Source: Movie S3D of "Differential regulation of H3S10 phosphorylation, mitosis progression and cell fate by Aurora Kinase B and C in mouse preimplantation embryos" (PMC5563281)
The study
The authors raise or lower the mitotic kinases AurkB and AurkC in part of the early mouse embryo by injecting mRNA or siRNA, then examine cell division, the transcription factor Oct4 and cell fate.

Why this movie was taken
It is one of five representative embryos (control, AurkB or AurkC overexpressed, AurkB or AurkC knocked down) in a fluorescence decay after photoactivation assay. One blastomere was injected at the late 2-cell stage; here, probably with siRNA against AurkB. H2B-mCherry (red) marks nuclei of the injected cell's daughters. Oct4-paGFP (green) is Oct4 fused to a GFP that becomes fluorescent after 405 nm light, aimed at the nucleus. Red and green overlap as yellow or orange; the embryo is in grey. Single panel, confocal, about 10 min between frames, printed clock 0.365 to 230.358 min. Scale bar 20 µm.

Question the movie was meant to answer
How does the photoactivated Oct4-paGFP signal in the nucleus behave over about four hours in this embryo?

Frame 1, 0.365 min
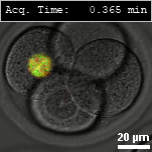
This is a mouse embryo at the 4-cell stage, its blastomeres still rounded and distinct inside the zona pellucida, so it has not compacted. Oct4 is a DNA-binding transcription factor that supports pluripotency. It is made in the cytoplasm and imported into the nucleus, where it alternates between diffusing and binding chromatin. Earlier photoactivation work linked longer Oct4 retention in 4-cell blastomeres to an inner-cell-mass fate [PMC11867617]. In stem cells AurkB phosphorylates Oct4 in G2/M and releases it from chromatin [PMC4798952], so lowering AurkB, the probable treatment here, might alter how long Oct4 stays, though an effect in interphase is less certain.

The 405 nm pulse marks one cohort of Oct4. Newly made or imported molecules stay dark, so a falling signal would report export, degradation or bleaching, without separating them.

One blastomere now holds a bright activated cohort throughout a round nucleus about 15 µm wide, overlapping H2B-mCherry. The smooth outline and dispersed histone indicate interphase, with no condensed chromosomes. Its cytoplasm is dark, as expected when only nuclear Oct4 was activated, so this does not show that the cytoplasm lacks Oct4. One neighbour carries a barely detectable trace of H2B-mCherry, probably the out-of-focus nucleus of the injected sister; the others show none in this plane.

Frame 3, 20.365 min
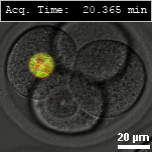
The blastomere is keeping nearly all of its marked Oct4 in the nucleus over these first 20 minutes. Oct4-paGFP dims by only about 3%, while H2B-mCherry brightens by about 9%, so most of the shift in their balance comes from the histone, not from Oct4 leaving. The nucleus also widens from about 15 to 16 µm; a small settling of focus, or growth with added H2B-mCherry, could explain both. The cytoplasm stays dark. Oct4's binding to chromatin lasts well under a second in stem cells by one measure [PMC7089971], so this persistence does not mean that the same molecules sit fixed. More likely they rebind inside the nucleus, and any that leave are partly re-imported. Some export could still go unseen, because the cytoplasm has roughly twenty times the nuclear volume and would dilute it.

An off-centre region about 4 µm across, poorer in Oct4 from the start, now stands out clearly, with a second, smaller one appearing beside it. They are probably nucleoli or their precursors, which exclude Oct4 in stem cells [PMC7089971]. The nucleus remains round and in interphase.

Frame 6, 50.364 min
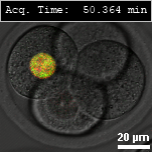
The blastomere is losing its marked Oct4 slowly: by 50 minutes the cohort still fills the nucleus, about 8% dimmer than at activation, with no detectable Oct4-paGFP in the cytoplasm. Export, degradation or bleaching could lower Oct4-paGFP. H2B-mCherry is by now about 14% brighter, so newly translated histone or a focus change also shifts the balance; only the activated Oct4 cohort cannot be replenished.

Two Oct4-poor regions, each about 4 µm across, now share the nucleus with a smaller third. Rounded bodies seen in transmitted light lie at the same places, which supports nucleoli or nucleolus precursors. Several per nucleus are normal: mouse embryos average about eleven early in the 4-cell stage and three late in it [PMC3517311]. H2B-mCherry is nearly as bright in these regions as elsewhere, perhaps from chromatin around, above and below each body. The round nucleus stays in interphase.

The neighbour's trace of H2B-mCherry has become a faint haze, strengthening the case for an injected sister whose nucleus is out of focus.

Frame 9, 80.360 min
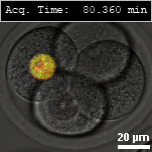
The nucleoli of the marked cell are rearranging: between 60 and 70 minutes two neighbouring Oct4-poor regions, each about 4 µm across, give way to one region 5 to 6 µm across. Transmitted light likewise shows one large round body where two lay side by side. Two 4 µm spheres joined would make one of about 5 µm, so the bodies have probably fused, as liquid-like nucleolus precursors do in zygotes [PMC6101414]. A turn of the nucleus or a focus shift could still contribute. H2B-mCherry remains nearly even across the region.

The cohort of marked Oct4 continues to fall gently, by about 7% over this half hour, to roughly 86% of its starting brightness. The cytoplasm stays dark, so any exported Oct4 is too dilute to see or is re-imported.

The nucleus has kept its width, between 16 and 17 µm, giving no support to continued growth. The probable sister's faint H2B-mCherry haze persists. The marked cell shows no condensed chromosomes, so division has not diluted its Oct4; the sister is too far out of focus to judge.

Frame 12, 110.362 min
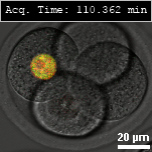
The blastomere continues to lose its marked Oct4 slowly. Oct4-paGFP falls by about 5% between 80 and 110 minutes, leaving roughly 82% of its starting brightness, while H2B-mCherry hardly changes, so this step is not caused by added histone. Oct4 still fills the nucleus and the cytoplasm stays dark. A cohort lost with a 30-minute half-life would be down to about 8% by now, so net removal is much slower. Rebinding and re-import remain likely reasons; this embryo alone cannot show whether low AurkB contributes.

The large Oct4-poor region, 5 to 6 µm across, has kept its place in the nucleus throughout this interval, and a round body in transmitted light coincides with it. A smaller region, about 3 µm across, also persists on the other side of the nucleus. Both are probably nucleoli or nucleolus precursors, though H2B-mCherry is only slightly weaker over the large one.

The nucleus remains round, in interphase and between 16 and 17 µm wide. The adjacent probable sister keeps its faint H2B-mCherry haze, and the embryo's blastomeres remain rounded and uncompacted.

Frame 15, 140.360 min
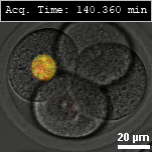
The blastomere still keeps most of its marked Oct4 in the nucleus at 140 minutes, roughly 78% of the starting brightness after a further fall of about 4%. The loss continues at its slow pace and the cytoplasm stays dark.

The large Oct4-poor region has faded into the surrounding nucleus since about 120 minutes, yet the body behind it has not dispersed: transmitted light still shows a sharp, round outline 5 to 6 µm across in the same part of the nucleus. Most likely the nucleus has drifted or turned, so that the confocal section now passes nearer the edge of this probable nucleolus and collects Oct4 beside it. Oct4 entering the body would look similar but is less likely. Nucleoli normally break down at mitosis, and this nucleus shows no condensing chromosomes.

The probable sister's H2B-mCherry haze has become more evident, probably because its nucleus or the focus moved, since the marked nucleus brightens far less in H2B-mCherry. The cells still have rounded outlines, so there is no sign of compaction.

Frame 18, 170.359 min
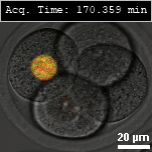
The blastomere still holds much of its marked Oct4 in the nucleus at nearly three hours, about 73% of the starting brightness. Oct4-paGFP falls by some 6% over this half hour and H2B-mCherry rises by about 3%, so both move the balance toward the histone. This continues the slow trend since activation and fits gradual loss of the cohort, bleaching and some added H2B-mCherry. The cytoplasm remains dark, so any exported Oct4 is either too dilute to see or re-imported.

The Oct4-poor region remains as a weak, off-centre patch throughout the interval. The round body in transmitted light also keeps its size and stays beside it, now only partly overlapping the patch. A lasting nucleolus or precursor that has shifted relative to the confocal section explains this better than one that dispersed and re-formed.

The nucleus stays round and about 16 to 17 µm wide, with no condensing chromosomes, so the cell remains in interphase. The probable sister keeps its faint H2B-mCherry haze, without a comparable Oct4-paGFP signal, as expected if only one nucleus was activated. The blastomeres remain uncompacted.

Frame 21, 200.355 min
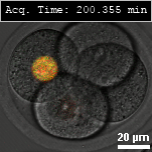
The blastomere still keeps about 69% of its marked Oct4 brightness in the nucleus at 200 minutes. The fall over this half hour is about 6%, much like earlier ones, so the loss is neither speeding up nor levelling off. Oct4-paGFP fills the round nucleus, still between 16 and 17 µm wide, and the cytoplasm stays dark. Dispersed H2B-mCherry shows that mitosis has not started.

Two small Oct4-poor patches, each 3 to 4 µm across, now lie on opposite sides of the nucleus. The round body in transmitted light is still sharp and lies mostly beside them, with little Oct4 deficit over it. This again suggests that the confocal section misses the middle of a persisting nucleolus or precursor.

The probable sister's H2B-mCherry haze has strengthened and surrounds a compact bright spot seen in transmitted light, with a second spot at its edge. The central spot could be a nucleolus in an out-of-focus interphase nucleus, but a cytoplasmic granule is not excluded. The marked nucleus gains almost no H2B-mCherry meanwhile, so movement of the sister's nucleus toward the plane explains the haze better than new histone. The blastomeres remain rounded and uncompacted.

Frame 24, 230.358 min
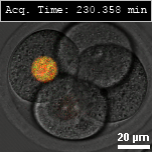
The blastomere ends the recording with about two thirds of its marked Oct4 brightness still in the nucleus. Oct4-paGFP falls by some 3% between 200 and 230 minutes, apart from a brief focus dip at 220, and the cytoplasm remains dark. Over nearly four hours the fall is steady, with an apparent half-life near 6 hours on this uncalibrated display, probably because molecules repeatedly rebind chromatin and re-enter the nucleus. Export, degradation and bleaching cannot be separated. The control embryo of the same series keeps a similar fraction, about 65%, so this pair gives no sign that low AurkB slows the loss.

Two small Oct4-poor patches persist off-centre, beside the round body still visible in transmitted light. This probable nucleolus has outlasted the clear Oct4 gap that once marked it. The four blastomeres are each about 45 µm wide. The marked cell and probable sister fit the two daughters of one injected 2-cell blastomere.

At this stage a cell cycle usually lasts around 10 to 12 hours and compaction comes later, so four hours in interphase with rounded cells is expected. It does not test whether low AurkB disturbs mitosis.

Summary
Oct4 is imported into the nucleus, where it alternates between diffusing and brief DNA binding, so a marked cohort persists if rebinding and re-import outweigh loss. At 0.365 min, one blastomere of this uncompacted 4-cell embryo holds activated Oct4-paGFP throughout its interphase nucleus. The cytoplasm is dark because only nuclear Oct4 was activated.

The cohort then fades steadily, to about 92% of its starting brightness at 50 min, 82% at 110 min, 73% at 170 min and 67% at 230 min. H2B-mCherry brightens by about a quarter, so the Oct4-to-histone balance nearly halves. No exported Oct4 becomes visible in the cytoplasm, where dilution could hide it.

Oct4-poor regions match round bodies in transmitted light, probably nucleoli or their precursors; two appear to merge near 60 to 70 min. The nucleus stays round, without condensed chromosomes, so mitosis did not dilute the cohort. A neighbour, probably the injected sister, shows only an H2B-mCherry haze. The AurkB knock-down itself is inferred from file order.

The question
The movie answers this for one embryo. Nuclear Oct4-paGFP falls by about a third over 230 min, close to a single exponential with an apparent half-life near 6 hours and no sudden loss. Each half-hour step, about 3 to 7%, exceeds the frame-to-frame scatter of about 1%.

The rate is only apparent: the display is uncalibrated, and export, degradation and bleaching all count as loss. Read the same way, the series' control keeps about 65%, the AurkC-overexpressing embryo 73%, and the AurkB-overexpressing and AurkC knock-down embryos about a third. AurkB knock-down therefore shows no clear slowing relative to the control. These are single embryos with possibly different display and focus, so separate-channel traces from several embryos are needed.

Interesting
1. Two Oct4-poor regions of about 4 µm become one of 5 to 6 µm near 60 to 70 min, and one large round body then persists in transmitted light to the end. Fusion of nucleoli would explain this; they fall in number during the normal 4-cell stage [PMC3517311]. My confidence is moderate, because H2B-mCherry stays nearly even there and the nucleus may turn. Z-stacks with a nucleolar marker, such as nucleophosmin, would test it.

2. The marked nucleus widens from about 15 to between 16 and 17 µm by 50 min, then stops. Early interphase growth could dilute Oct4 without removing it, but H2B-mCherry brightens meanwhile, so dilution alone does not fit and focus settling may explain both. My confidence in growth is low. Three-dimensional nuclear volume and total Oct4-paGFP would separate dilution from loss.

3. The probable sister's H2B-mCherry haze grows about sixfold above background, while H2B-mCherry in the marked nucleus rises only about a quarter. Continuing translation should raise both, so movement of the sister's nucleus toward the plane probably explains most of the haze. My confidence is moderate. The smaller rise could still be new histone, weakening H2B-mCherry as a stable reference. Z-stacks of both sisters, with and without a translation inhibitor, would test this.

